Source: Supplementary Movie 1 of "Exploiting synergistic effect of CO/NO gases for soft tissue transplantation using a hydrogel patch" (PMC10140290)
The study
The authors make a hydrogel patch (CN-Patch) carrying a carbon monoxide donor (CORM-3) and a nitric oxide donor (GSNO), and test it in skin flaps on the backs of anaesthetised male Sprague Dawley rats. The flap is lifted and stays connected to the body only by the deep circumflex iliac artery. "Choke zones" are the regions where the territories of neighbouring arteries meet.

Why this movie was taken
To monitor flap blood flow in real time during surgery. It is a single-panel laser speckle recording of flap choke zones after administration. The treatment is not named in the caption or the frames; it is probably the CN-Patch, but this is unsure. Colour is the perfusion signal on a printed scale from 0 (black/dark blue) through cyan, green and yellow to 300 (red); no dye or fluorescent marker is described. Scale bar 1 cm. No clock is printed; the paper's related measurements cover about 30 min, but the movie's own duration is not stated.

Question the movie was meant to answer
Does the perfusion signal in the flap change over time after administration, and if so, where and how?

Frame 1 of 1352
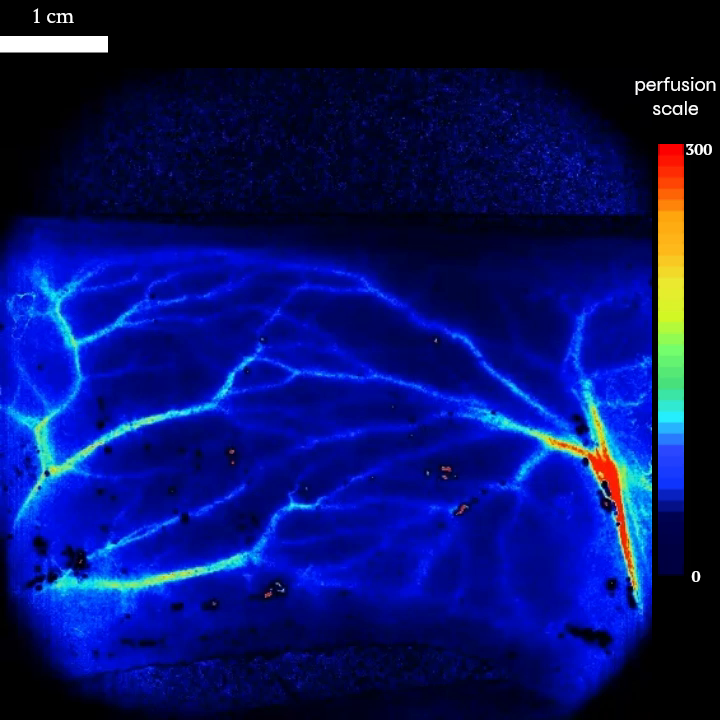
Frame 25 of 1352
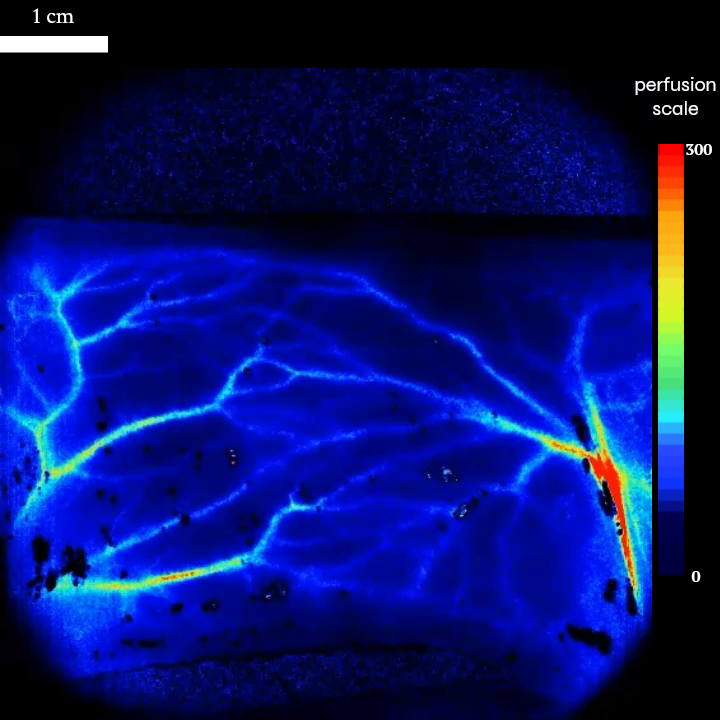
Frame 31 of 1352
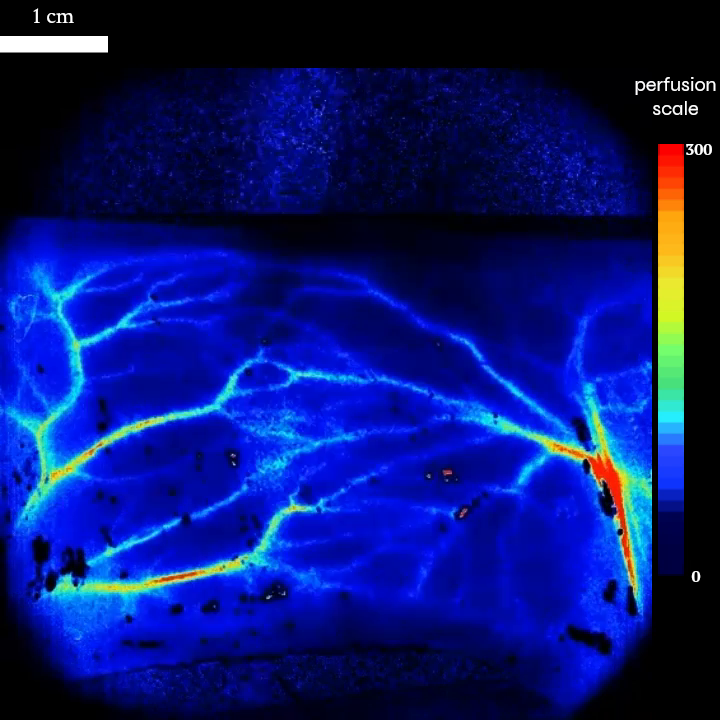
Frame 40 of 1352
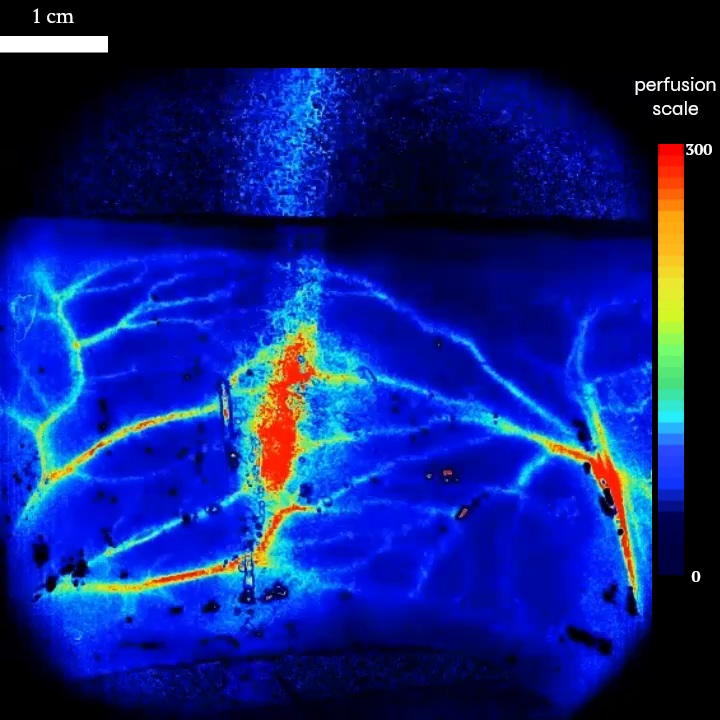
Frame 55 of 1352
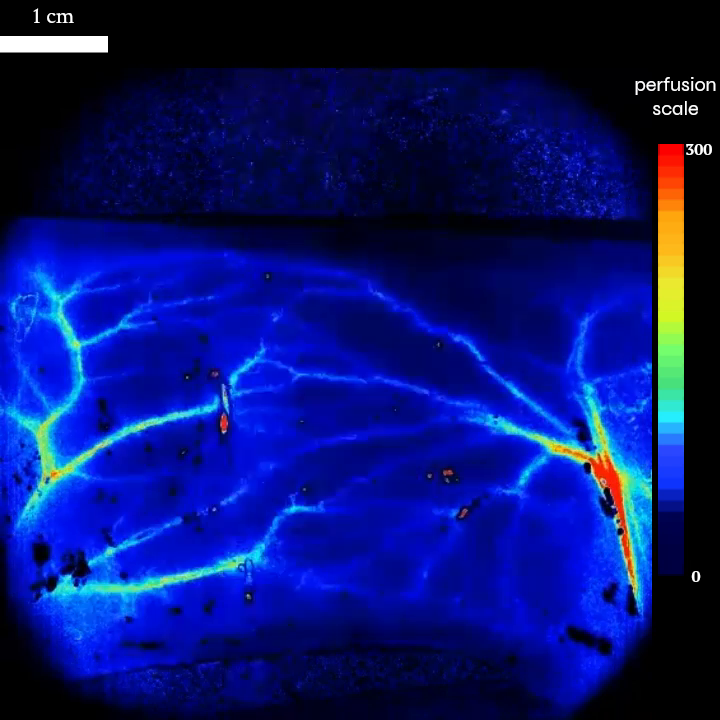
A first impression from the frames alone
Vessel dominance changes: the trunk becomes the strongest far-side vessel while the middle vessel's link end returns to its starting level. Seen: at frame 1 the middle vessel carries a signal at least as strong as the edge trunk. From frame 130 the trunk overtakes it, saturates and stays high. The middle vessel's link end rises only temporarily and is back near its starting level at the end. Inference: if the middle vessel were the trunk's main feeder, the two should keep pace, so the trunk is probably fed or drained by other routes, or the middle vessel and trunk differ in type (artery or vein).

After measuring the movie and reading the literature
One skin-flap vessel stays bright, its branch fades
In one treated rat skin flap, a large vessel at the far edge doubles its blood-flow signal and keeps it, while a vessel joining it stays raised only near the junction and fades to its starting level further along; 3 of 6 neighbouring vessels show this split, and the movie cannot tell which vessel feeds which.

The measurements that would decide which vessel feeds which (flow direction, volume flow, artery or vein) are absent from this movie. The feeding question therefore stays open, and everything below concerns one animal.

A raised skin flap depends on blood crossing narrow "choke" links between vessel territories. The first reader saw a far-edge trunk overtake a middle vessel that joins it, and inferred that the middle vessel is probably not its main feeder.

The overtaking is real: trunk and middle vessel read 129 and 137 at the start, 209 and 164 at frame 130, and 265 and 150 at the end. Gain change and drift do not explain it. The details need correcting. The trunk leads by frame 64, just after application, partly because the middle vessel dipped. Only the middle vessel's central and link stretch returns to base (0.93-1.06); next to the trunk it stays near 1.5, and beyond the link 1.2-1.3. From about frame 500 the lower vessel matches the trunk near the display ceiling, so "strongest" cannot be judged.

The split along the middle vessel appears in 3 of 6 far-side vessels: middle, lower and second lower keep 0.91-1.17 of their rise near the edge but 0.05-0.30 toward the choke zone. The top, second and upper-arc vessels keep 0.71-0.80 at both ends. In the middle and lower vessels the faded stretches lie beside the application streak. That suggests a local difference, but vessel type or a surface film could also give it.

The reader's inference does not follow from brightness. Two stretches of one continuous-looking vessel end 1.5 and 1.0 times base, and published work ties the speckle index to velocity and vessel blood content. Unequal signal therefore neither shows nor excludes feeding. Other routes remain possible: the upper branches kept most of their rise.

Several checks went against a calibre explanation. Width and peak moved oppositely in only 2 of 6 stretches, and that measure is biased by background. Opposite swings between stretches were visible in 2 of 6 raw events, with correlations near zero unless a shared signal was removed. I keep calibre change as inference only.

The paper reports overall perfusion gain, and its one CN-Patch example keeps the connecting vessel bright at 30 min, so the fade is not repeated there. The nearest known work shows choke arteries and veins in rat flaps responding differently over hours to days. What remains new is a minutes-scale, uneven response along some vessels of one flap with no control movie: a modest new case of a known kind.

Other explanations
1. Artery versus vein, or an unresolved artery-vein pair (about 30%). For: trunk width about 11 px, about 1 mm at 107 px/cm, against a 0.2-0.3 mm pedicle; two parallel strands in the second lower vessel; choke arteries and veins behave differently after surgery (PMC7061670). It would also allow 3 of 6 vessels to differ from the rest. Against: the split lies within a continuous-looking vessel. Untested: no dye or oxygenation.
2. Trunk fed or drained mainly by other routes, the first reader's view (about 15%). For: the trunk has other branches and leaves the field on the left; the 3 upper branches kept 0.71-0.80 of their rise, so they could supply it or drain into it. Against: the inference from unequal signal does not hold, and the Methods leave one pedicle only. Not excluded.
3. Optical or display cause (about 10%): fluid or gel film over the centre, glare, clipping. For: the faded stretches lie beside the application site. Against: steady board, stable registration, and nearby tissue (mid 71 to 78, central 76 to 83) and the links beyond stay above base. Not excluded.

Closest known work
Nearest: PMC7061670 (opened, selected passages), rat dorsal perforator flap endoscopy with laser perfusion imaging. Same: vessels in one choke zone respond differently (arteries constrict at 1 h while veins dilate). Differs: no CO/NO donor, hours to days. What is left as new: a minutes-scale divergence between a trunk and its joining vessel, with a split along 3 of 6 vessels, in one animal.
PMC4850477 (opened, selected passages): speckle index relates to velocity and to vessel diameter/blood content; explains why brightness is not volume flow. Microvessels, no flap.
PMC3938546 (opened, selected passages): an NO donor constricts meningeal and dilates cortical arterioles in rats. Brain, systemic dose.
PMC4981354 (opened, selected passages): rat flap with added artery or vein; perforator arteries have accompanying veins. No minute-scale vessel data.
PMC10199301, PMC10404892, PMC8885991: search results only, not opened.

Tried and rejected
- Gain change and drift as the cause.
- A field-wide, purely position-dependent split: came out in 3 of 6 vessels only.
- Narrowing with brightening as a general rule: 2 of 6 stretches, so calibre change is kept only as inference.
- Opposite swings as a firm result: 2 of 6 raw events, and control-dependent correlations. The earlier shift test used a whole-field control that contains the vessels themselves, so it is not relied on.
- Right-stem paths in a check were misplaced; re-measured in a check (about 285 at base, already near the ceiling).
- Summed excess as volume flow: too dependent on clipping and background (trunk 2.4 to 5.6-fold by line).
- Treatment identity (CN-Patch or CORM+GSNO) could not be settled.

